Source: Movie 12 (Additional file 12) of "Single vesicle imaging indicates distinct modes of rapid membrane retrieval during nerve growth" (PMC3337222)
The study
The authors culture spinal neurons from stage 22 Xenopus laevis embryos on uncoated glass and briefly label single, actively extending growth cones (the motile axon tip) to film how they take up surface membrane and fluid.

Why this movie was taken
It uses the fluid-phase version of the assay on one growth cone; no drug treatment is mentioned. Alexa-488 dextran (10,000 MW, shown in grey), a marker of extracellular fluid, is puffed from a micropipette 80 µm in front of the leading edge (top arrow in frame 1). A second pipette with buffered saline (left arrow) then washes away dextran that was not internalised. Dextran outside the cell is also bright until washed away; signal remaining afterwards is taken as internalised. The matching figure gives the pulse as starting at 0:00 and lasting 10 s, with washing from 0:10 to 0:15. A drawn white line is visible in the last frame; the caption does not explain it, but it probably outlines the growth cone. Confocal, single panel; printed clock (min:s) from -00:03 to 02:31, about 2 s per frame judging by the frame count. Scale bar 5 µm.

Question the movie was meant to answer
After the wash, where in the growth cone is internalised dextran seen, what shapes does it have, and does it change or move over time?

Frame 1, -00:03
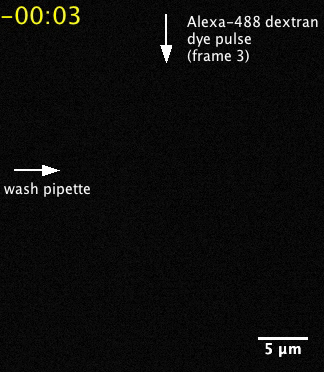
The growth cone at the tip of this spinal axon is crawling over bare glass, and it has not yet met any dextran. Growth cones generally have a thin, actin-rich periphery of lamellipodia and filopodia, where actin flows rearward, and a thicker central domain where microtubules deliver organelles and vesicles from the axon. To extend, the neuron adds membrane by exocytosis while retrieving some by endocytosis. Retrieval can use small clathrin-coated vesicles, tubules, or large macropinosome-like vacuoles, and each encloses some of the surrounding fluid.

Dextran of 10,000 MW does not cross intact membrane, so it should enter only inside compartments that were open to the medium during the 10 s pulse. Whatever survives the wash would then report where fluid was captured, although dextran stuck to the surface or glass, or held in deep folds still open to the outside, could look similar at first. Movement or change of shape over time would help separate these.

Three seconds before the pulse, the field is uniformly dark. The growth cone itself is unlabelled and cannot be seen, so its shape and activity are unknown here. The darkness does show negligible autofluorescence and no leaked dextran, so discrete signal appearing later can be attributed to the pulse.

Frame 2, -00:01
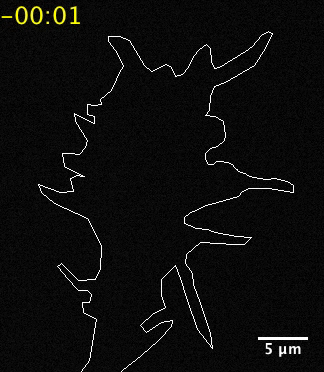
The growth cone still has no detectable internal signal two seconds later. Inside and outside the drawn line are equally dark, so this is a second clean baseline, and there is no uptake to interpret yet.

What is new is anatomical. The line, an annotation rather than fluorescence, probably traces the cell margin from another image, so the earlier note's unknown shape can now be filled in, though the exact time of the trace is uncertain. It shows a broad growth cone, roughly 12 µm across, narrowing rearward into its axon, with its leading edge facing the dextran pipette. Slender projections several micrometres long are probably filopodia supported by actin bundles, and the scalloped margin between them probably belongs to lamellipodia.

That much exposed edge offers many places where ruffles or membrane folds could trap fluid, but the outline alone cannot show which are active. It does provide a map for judging whether dextran later lies in the periphery, the centre or outside the cell.

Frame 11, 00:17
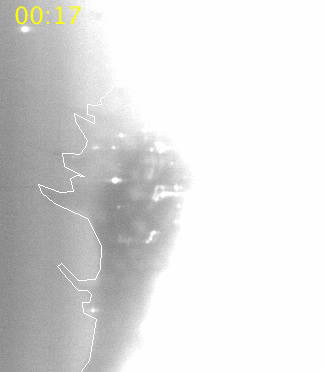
The growth cone has now been bathed in dextran, and the first candidate endocytic compartments stand out inside it. Dextran reached the field between 00:01 and 00:03, then saturated all of it until 00:15, before the wash began clearing the side nearest its pipette. The compartments therefore filled unseen, within about 14-16 s, and where fluid entered cannot be read. The thicker body looks like a dim shadow against the surrounding fluid, as expected if intact membrane keeps dextran out of the cytosol.

Within that shadow, mostly in the central part of the growth cone, lie round puncta and brighter, bent tubules, one about 3 µm long and running toward the margin facing away from the wash pipette. Many outshine the partly washed fluid beside them, so they probably hold dextran captured when its concentration was higher. The tubules could be elongated endosomes, or membrane folds still open to the medium.

Internalisation is not yet proven: dextran remains outside, saturating the leading edge and the side away from the wash, and a similar bright spot lies outside the cell, perhaps stuck to the glass.

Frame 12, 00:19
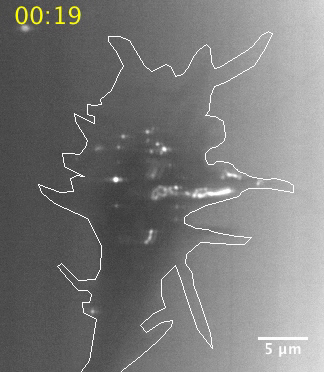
The growth cone keeps its bright compartments while the wash sharply lowers the dextran around it, by about half within 2 s on the wash side, which strengthens the case for internalisation. Dextran this small should diffuse out of an open fold several micrometres long in roughly a second, so a sealed compartment is likelier, though a narrow neck or sticking to membrane could delay loss. The spot outside the cell also persists, so retention alone is not proof.

With the glare gone, the tubule called about 3 µm long is seen to continue to roughly 8 µm, from a beaded, looped end in the centre to the base of a filopodium on the side away from the wash. Signal dips sharply at a beaded neck between the looped end and the outer stretch, which is about 4.5 µm long, so this could be one tubule with a constriction or two lying end to end. Shorter segments lie near the filopodium base. This alignment suggests fluid entered there, or that the compartment follows cytoskeletal tracks; neither is shown.

The bright patch further forward resolves into separate puncta, and none appear in the foremost periphery, although it faced the pulse. Puncta visible in both frames have barely moved.

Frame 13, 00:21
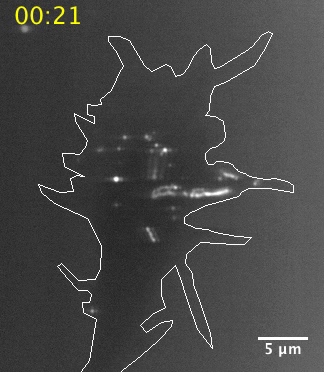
The growth cone is now handling its dextran-filled compartments in different ways: tubules change shape and orientation while most puncta stay nearly still. The short tubule nearest the axon, about 1.5 µm long, has swung to the opposite slant within 2 s. Further forward, a hazy patch now appears as faint parallel streaks about 2.5 µm long, aligned with the growth cone's long axis, and the looped end of the long tubule is smoother. Such flexing suggests mobile endosomes, perhaps pulled by motors on microtubules or carried by cytoplasmic movement, rather than dextran stuck to glass. The doubled edges could be folded or flattened membrane, or one moving tubule recorded twice.

The surrounding fluid has dimmed greatly again, yet the long tubule stays bright, further favouring sealed compartments. The brightest punctum has barely moved, while a few others shifted by roughly 0.5 µm, with no shared direction evident yet. The foremost periphery still lacks discrete signal.

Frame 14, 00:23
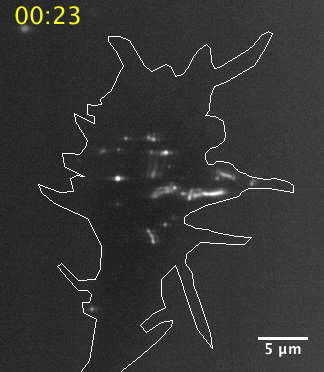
The growth cone is drawing its dextran-filled compartments gently inward from several sides. Forward puncta slip rearward by only about 0.1-0.2 µm, those near the wash-side margin shift inward by up to 0.4 µm, and so do the short segment and the punctum at the filopodium base. The outer end of the long tubule pulls back about 0.6 µm. Because the spot outside the cell stays put, this is not stage drift, and the shared direction not evident earlier is beginning to emerge. Rearward actin flow or actomyosin contraction could carry them. Two faint puncta behind the long tubule break the pattern, apparently stepping about 1 µm rearward toward the short tubule, a larger move that motors could produce, but one 2 s step cannot decide.

The long tubule is also remodelling: its looped central end narrows, and its outer stretch gains a short oblique spur at the inner end. That could be branching, bending or an overlapping neighbour. The short tubule nearest the axon bends but keeps its slant. The surrounding fluid has dimmed again without matching loss from the tubules, as expected of sealed compartments.

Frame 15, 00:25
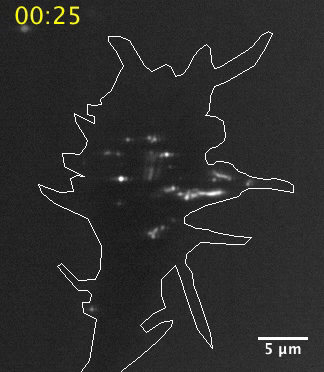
The growth cone keeps gathering its dextran compartments toward its middle while its tubules change shape faster than its puncta. The inward drift now spans two steps: wash-side puncta and the short segment at the filopodium base each shift about 0.3-0.5 µm from opposite sides, while forward puncta slip rearward only 0.1-0.2 µm and the spot outside the cell stays put. Retrograde actin flow in growth cones commonly runs at a few µm/min, which could account for the forward puncta; the faster sideways steps probably also need contraction or motors.

The long tubule loses over 1 µm of its looped central end, leaving faint haze, so this part may have retracted, thinned or left the focal plane. The short tubule nearest the axon becomes a compact, forked cluster, and a nearby punctum moves about 0.4 µm to lie beside it. Folding, branching or the start of breakup could explain the fork; neither fission nor fusion is resolved.

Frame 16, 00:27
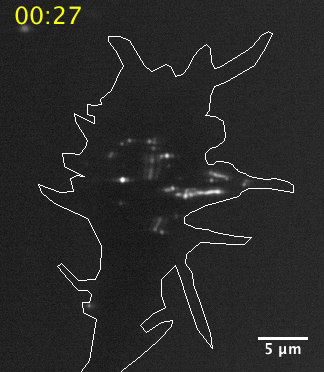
The growth cone still draws its dextran compartments toward the middle, now also from behind. The wash-side puncta, the short segment and the outer tip of the long tubule each move inward about 0.2-0.4 µm, slower than the previous step in places. Meanwhile the cluster nearest the axon and a faint punctum beside it move forward about 0.5 µm, and the spot outside the cell stays put. Retrograde actin flow alone would not carry rear compartments forward, so actomyosin contraction or motors probably contribute.

The forked cluster opens into a dim, slanted tubule about 1.5 µm long with a brighter punctum beside its rear end. Unfolding, fission or two compartments moving apart could explain this. The forward pair of puncta also spreads, with one spot now about 0.7 µm behind it. The long tubule keeps its bright, beaded form without further shortening, so its earlier loss of the looped end was not steady retraction. The foremost periphery remains empty.

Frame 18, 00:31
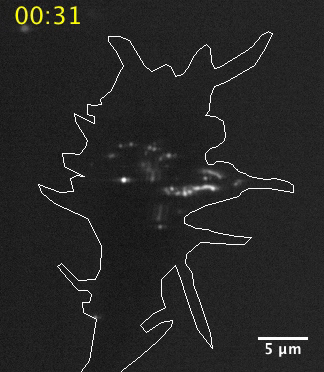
The growth cone now pulls its dextran compartments in mostly from the side away from the wash. The short segment there, its neighbouring punctum and the punctum at the filopodium base all move about 0.6-0.8 µm toward the centre, against the wash, so fluid flow is not pushing them.

The long tubule's outer tip also comes in about 0.8 µm while its central end hardly moves, and the tubule shortens by roughly 1 µm and becomes wavy. The short segment also arches. Buckling under compression, probably from actomyosin contraction or retrograde flow, fits this better than motor pulling, which should straighten tubules. Its beads become more distinct, but it has not visibly separated.

Elsewhere, the parallel streaks become an irregular clump. The rear tubule turns nearly parallel to the axis and advances about 1 µm, mostly in the last 2 s, while its punctum moves forward, then slips back. This independent motion favours two compartments. Most forward puncta slip rearward up to 0.6 µm, and the brightest barely moves.

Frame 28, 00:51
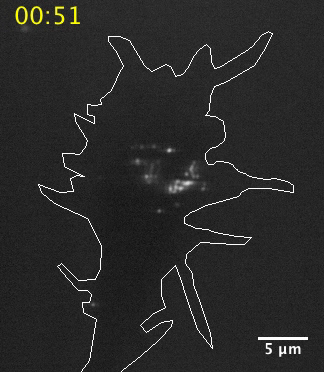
The growth cone has gathered its dextran compartments into a compact central group, shrinking their spread across its width from about 12 to 7 µm in 20 s. The compartments nearest the filopodium on the side away from the wash travel farthest: the punctum at its base comes in roughly 3.5 µm, and the short segment moves inward while turning upright. The long tubule's outer end retracts about 2 µm, leaving a thick, beaded tangle about 3 µm long. Folding under compression still fits, though the tangle could hide fission.

The brightest punctum stays anchored until about 00:45, then moves about 2.2 µm forward and inward over the next 6 s, a little over half of it in the first 2 s, and dims as it goes. Release onto a motor is plausible, with the dimming from defocus or lost cargo. The rear tubule advances and blends into the central streaks, while its punctum shuttles back and forth, as motor-driven endosomes often do. The foremost forward puncta have stopped slipping rearward, so retrograde flow alone cannot explain this mainly sideways convergence.

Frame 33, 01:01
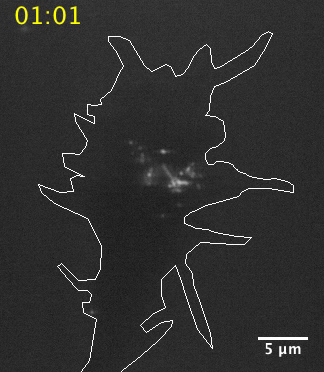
The growth cone has largely stopped gathering its dextran compartments, whose spread across its width holds near 7 µm, and is now remodelling the central group. The tangle left by the long tubule first becomes branched at its central end. Then, between 00:59 and 01:01, a thin, straight tubule about 2 µm long appears there, slanting forward toward the wash side.

About 1 µm/s is typical of motors on microtubules, and pulling should straighten a tubule, so a motor may have drawn it from the tangle; compression alone would not predict this. A hidden tubule swinging out or coming into focus could look the same after one step.

The forward puncta regroup without a shared direction: the bright one moves about 0.6 µm toward the wash side, while the faint row breaks into a slanted chain. Behind the group, one punctum steps rearward and dims, and a faint spot at the axon margin slips rearward about 0.8 µm. No compartment clearly leaves the group for the axon.

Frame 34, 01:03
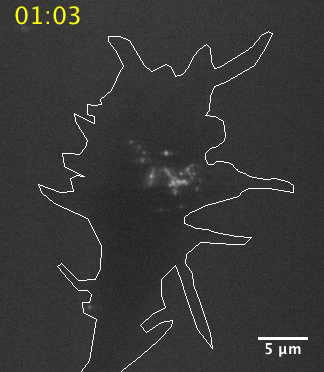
The growth cone is being bathed again in dilute dextran, yet its compartments do not brighten with the fluid, as expected if they are sealed. The fluid brightens first on the wash side, so dextran probably returned with the wash flow.

Most compartments stay in the central group and flex or shuttle over short distances. The thin tubule that appeared at 01:01 persists at the same slant, so it was not a one-frame artefact. Its forward tip draws back about 0.3 µm and it looks slightly thicker, which suggests a brief extension that relaxed or lost its pull rather than continued motor-driven elongation.

Beside it, the hazy wash-side cluster sharpens into a slanted streak about 1.5-2 µm long with a bright punctum along it, either a tubule rotating into focus or neighbours lining up. The tangle gains a short rearward spur.

Several compartments reverse: the bright forward punctum moves back about 0.3 µm, the rear punctum advances roughly 0.6 µm, and the axon-margin spot moves forward about 0.5 µm. Such back-and-forth steps fit opposing motors or local cytoplasmic jostling better than steady flow, and give no sign of net export into the axon.

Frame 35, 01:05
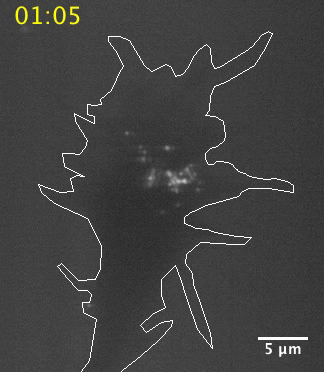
The growth cone reels its thin tubule back toward the central tangle, while two forward puncta travel outward. The tubule's forward tip, which had drawn back slightly in the previous step, now retreats about another 0.6 µm, leaving a rounded spot at the tangle's edge. Its short lifetime fits membrane pulled out by a motor and then recoiling under tension when the motor lets go. Rounding into a vesicle or tilting out of focus would look similar, and no fission is resolved.

The foremost faint punctum has apparently jumped about 1 µm forward and toward the wash side, and the bright one advances about 0.5 µm, while the puncta between them barely move. Steps against the expected retrograde flow, beside nearly still neighbours, favour motors acting on individual compartments over bulk movement. The wash-side streak keeps its slant, and the two faint rear puncta shift only about 0.3 µm, in different directions, with no export into the axon.

Dextran in the surrounding fluid keeps rising, to about twice its level at 00:59 above the dark baseline on the wash side. This is still far below the pulse, but fresh uptake can no longer be excluded.

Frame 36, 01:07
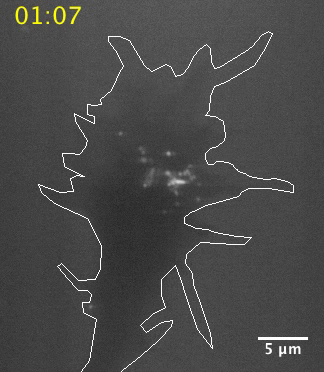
The growth cone keeps sending one dextran compartment outward while the others reverse or stay put. The foremost punctum moves about another 0.6 µm toward the wash-side margin, so its apparent jump at 01:05 now looks like part of a directed run, at about 0.3-0.5 µm/s. That fits motor transport, probably along a microtubule reaching outward. The bright forward punctum instead falls back about 0.6 µm, erasing its last advance, and the puncta between them barely move, so bulk flow cannot explain both.

The second wave of dilute dextran has crossed the cell: fluid beyond the leading edge and on the side away from the wash is now the brighter, while the wash side has stopped rising. The cell body stays darker than its surroundings, so its membrane still excludes dextran.

In the central group, part of the tangle sharpens into a smooth bar about 1.5 µm long, lying across the growth cone. Beads may have been pulled into line, or a tubule may have tilted into focus. The wash-side streak stretches into a clearer slanted tubule with a punctum at its rear end. The rounded spot left by the thin tubule persists without re-extending. A faint punctum behind the tangle apparently slips rearward nearly 1 µm, but nothing visibly enters the axon.

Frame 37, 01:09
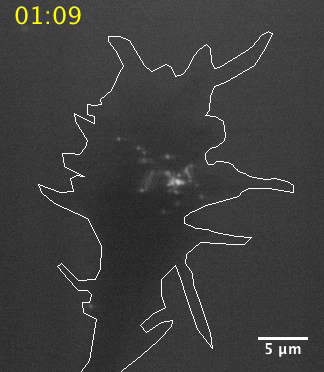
The growth cone has ended the outward run of its foremost dextran compartment, which now slips rearward about 0.6 µm with almost no further gain toward the margin. At roughly 0.3 µm/s, this is faster than typical retrograde actin flow. The puncta behind it shift less and without a common direction, so a motor reversing, or letting go under tension, is likelier than bulk flow. The run suggested at 01:07 was therefore brief, and not sustained export to the periphery.

The central compartments keep remodelling. The smooth bar reverts to an irregular, beaded clump, so its straight form was transient, through lost tension or a shift in focus. Beads beside it link into a hooked shape. The wash-side tubule lengthens to about 2.3 µm and dims as its rear punctum moves backward about 0.6 µm, as if being stretched by that end.

The punctum that slipped rearward at 01:07 holds its new position, and still nothing visibly enters the axon.

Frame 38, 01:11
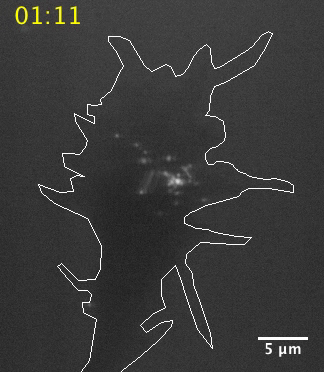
The growth cone moves its two foremost dextran compartments forward again, so the 01:09 slip did not permanently end the outward motion. Both shift about 0.4 µm in nearly the same direction, while the puncta just behind them barely move and the bright one drops back about 0.2 µm. Such matched steps fit compartments carried along one track, or a small patch of cytoplasm shifting together; one step cannot distinguish these. The stretching of the wash-side tubule slows: its rear punctum slips only another 0.2 µm while its forward end stays fixed. Its faint doubled edges may be two parallel membranes or one moving tubule caught twice.

At the tangle's outer edge, the hooked shape opens into a fork with a thin, straight strand, which fits a tubule unfolding under tension, with no fission resolved. One faint punctum moves about 0.4 µm outward and rearward to the margin between two filopodia, but without visible release. Still nothing enters the axon.

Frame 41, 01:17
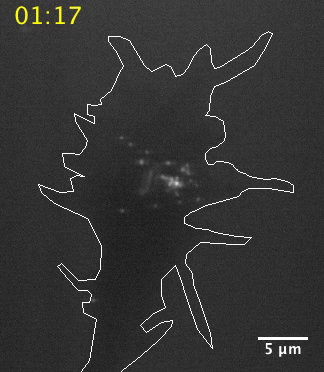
The growth cone has apparently separated a small dextran carrier from a larger endosome, the clearest fission candidate so far. The punctum at the rear of the wash-side tubule pulls away about 2.7 µm, rearward and toward the wash-side margin, while the tubule's front stays fixed. It creeps at 0.2-0.3 µm/s until 01:15, with the tubule's tail bent toward it. Then it jumps 1.6 µm in one step, and the tail springs back upright with a small hook. Slow stretching followed by release and a fast run fits motor pulling on a neck that breaks, although a separate vesicle merely docked there could also leave this way.

The two foremost puncta now close to about 1.1 µm apart, one slipping inward and the other moving outward, so their matched step at 01:11 was not a lasting shared movement. The fork at the tangle's outer edge compacts, and the punctum near the margin returns inward about 0.6 µm. The released punctum heads axonward but has not entered the axon.

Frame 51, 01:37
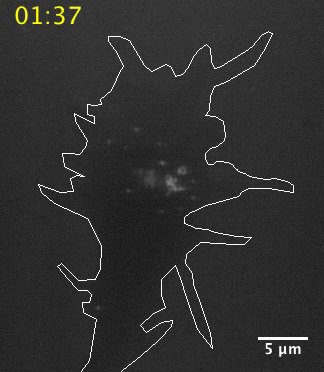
The growth cone brings its released dextran carrier back toward the central group: the punctum travels about 2 µm forward and inward, mostly by 01:27. This corrects the earlier "heads axonward" reading; the first run was short and bidirectional, as expected if opposing motors alternate.

The punctum closest to the wash-side tubule, on its wash side, slips onto the tubule's front and by 01:31 is no longer distinct. Docking, fusion or simple overlap could explain that. The bright forward punctum followed since 01:01 comes within about 1 µm of the same tubule front by 01:25 but stays separate, and still is at 01:37. The tubule then changes from an upright streak to a V and finally a haze, possibly tilting out of focus. The tangle extends a doubled tubule about 1.5 µm rearward at 01:23, then folds it back, so it remains dynamic over a minute after the wash.

The two foremost puncta separate to about 3 µm, one advancing and the other finally jumping toward the wash-side margin, again favouring individual transport. A faint spot creeps rearward about 0.8 µm along the axon margin, too slow for typical motor runs. Overall dimming could be mostly bleaching, since the immobile spot outside the cell has lost as large a share of its signal.

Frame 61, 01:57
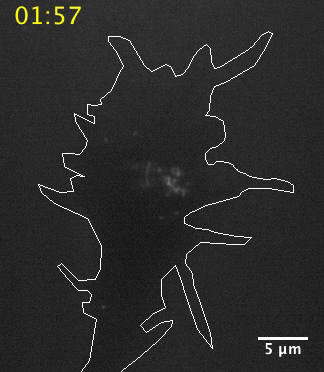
The growth cone sends a dextran compartment back into its axon. The released carrier leaves the wash side of the central group from 01:37, and a single punctum then lies at or behind it in every frame: about 5 µm further rearward at 01:43, at the entrance to the axon by 01:51, past the axon-margin spot at 01:53 and near the end of the field at 01:55. By 01:57 it is gone, probably out of the field. It covers about 17 µm in 18 s, averaging about 1 µm/s but ranging from 0.4 to 1.8 µm/s, with a slow stretch at 01:45-01:51. Such uneven speed suits dynein-driven transport; retrograde Rab5 endosomes in hippocampal axons average 0.8 µm/s with faster runs near 1.9 µm/s (PMC6385319). The motor is not shown, and the punctum is faint at 01:41 and 01:45-01:49, so its identity is likely rather than certain. The axon-margin spot is a separate compartment, visible throughout and nearly still.

The main endosomes stay behind. The wash-side haze sharpens by 01:53 into a thin, curved tubule about 2.5 µm long, so its earlier blurring was probably tilt or defocus rather than dextran release. The tangle extends an outward branch near 01:43, just as the punctum beside it disappears, perhaps by joining it. The bright forward punctum leaves its place by 01:39, with its destination unresolved. The two foremost puncta only jitter by about 0.5 µm, so transport still differs between compartments.

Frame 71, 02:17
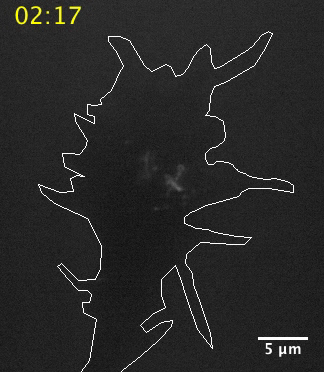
The growth cone holds its main dextran endosomes in the centre for two minutes after the wash, while folding and unfolding them. A ring about 0.8 µm across at the front of the tangle lasts until 02:03. It then collapses, and by 02:17 it is a knobbed arm joining a smooth bar. An opening ring suggests a looped tubule rather than a round vacuole, whose lumen should fill evenly.

The tangle's rear extension shortens by 02:01 as a hooked segment about 1 µm long appears just behind it, then shrinks to a dim punctum. This is a second fission candidate, though refocusing could mimic it. The wash-side tubule hooks toward a neighbouring punctum at 02:07, then straightens without visibly fusing.

The inner foremost punctum drifts about 1 µm rearward and toward the wash; its partner fades. At 01:59 the axon-margin spot is replaced by a fainter one about 2 µm further forward, which lingers there and dims. It may have stepped toward the growth cone within 2 s, or a different compartment may have come into focus. The compartment that ran down the axon is not seen returning.

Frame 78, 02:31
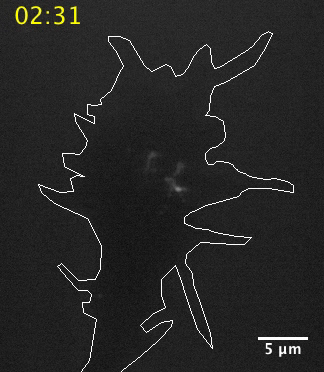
The growth cone ends the movie with most of its visible dextran still in two central, tubular groups, which bend rather than travel. The wash-side tubule stays upright until 02:21. Its front end then curls toward the tangle, forming a hook by 02:27 that persists to the end. A motor pulling its front end sideways or a cytoplasmic push could do this, and it does not visibly fuse. In the tangle, the knobbed arm remains, while signal gathers at the bar's rear end, which gains a short outward spur. Folding or refocusing could concentrate dextran there.

The faint compartment behind the tangle fades almost completely, so the second fission candidate cannot be confirmed. The remaining foremost punctum slips rearward about 0.7 µm. A faint axon-margin spot creeps axonward about 1.7 µm, at roughly 0.1 µm/s, which suits slow drift better than a sustained dynein run. Retention about two minutes after the wash strongly favours sealed endosomes. No further carrier leaves for the axon in this interval, so the large tubular endosomes are being held while export seems limited to small compartments.

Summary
A growth cone retrieves surface membrane by endocytosis, and each closing compartment traps extracellular fluid. Intact membrane excludes 10,000 MW dextran, so the growth cone body appears as a shadow in the labelled fluid. The field was dark before the pulse (-00:03 to 00:01), then saturated from 00:03 to 00:15. By 00:17 puncta and bent tubules were filled, and they stayed bright as the wash diluted the fluid (00:19-00:23). One tubule, or two end to end, reached about 8 µm, from the centre to a filopodium base.

From 00:21 to 00:51 the compartments converged, narrowing their spread across the cell from about 13 to 7 µm while the long tubule shortened into a tangle. Actomyosin contraction, actin flow and motors could all contribute. After 01:01 convergence largely stopped, and the compartments flexed, extended thin tubules and made short, bidirectional runs. A second, much weaker wave of dextran crossed the cell at 01:01-01:07 without brightening the compartments. A carrier apparently separated by 01:17 and ran about 17 µm rearward into the axon between 01:37 and 01:55. At 02:31 two dim tubular groups dominated the centre, with most puncta gone from view.

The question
The movie answers this largely for location and shape, and partly for fate. After the wash, dextran lies mainly in the central growth cone and in an early group toward one filopodium base, with almost none in the foremost periphery (00:19-00:23). It occupies round puncta and tubules about 1.5 to 8 µm long. The compartments gather centrally by 00:51, then bend, branch and move individually (01:01-01:17). Large tubules stay central to 02:31, while one small compartment very likely leaves by the axon (01:37-01:55).

Internalisation is strongly favoured, although dilute dextran surrounds the cell to the end and its brief return leaves minor later uptake possible. The entry site was not seen, because saturated fluid hid the cell until 00:17. Fission and fusion are unproven.

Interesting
1. The long tubule shortened and buckled as compartments converged sideways, sometimes against the wash. Contraction may compact endosomes centrally. I am confident of the convergence but only moderately of the mechanism. Blebbistatin, or dynein inhibition, with actin and microtubules imaged alongside, would separate contraction from motors.

2. A punctum crept from the wash-side tubule, jumped 1.6 µm between 01:15 and 01:17 as the tubule's tail recoiled, came back, then ran into the axon at about 1 µm/s on average, up to 1.8 µm/s. Small carriers may bud from retained tubules and return cargo toward the cell body. Confidence is fairly high for the axonal run, though the spot is faint midway, and low to moderate for fission, since a docked vesicle could also leave this way. Faster volumetric imaging with a membrane label, photobleaching one end to test continuity, and dynein inhibition would help.

3. Most puncta faded from view by 02:31 while tubules remained. Bleaching may be enough: the immobile spot outside the cell and the compartments together each lost about 80% of their signal between about 00:22 and 01:36. Puncta might also fuse with tubules, recycle to the surface or leave the focal plane. Confidence in any sorting is low. Z-stacks with less light exposure, plus recycling and late endosome markers, would distinguish these.

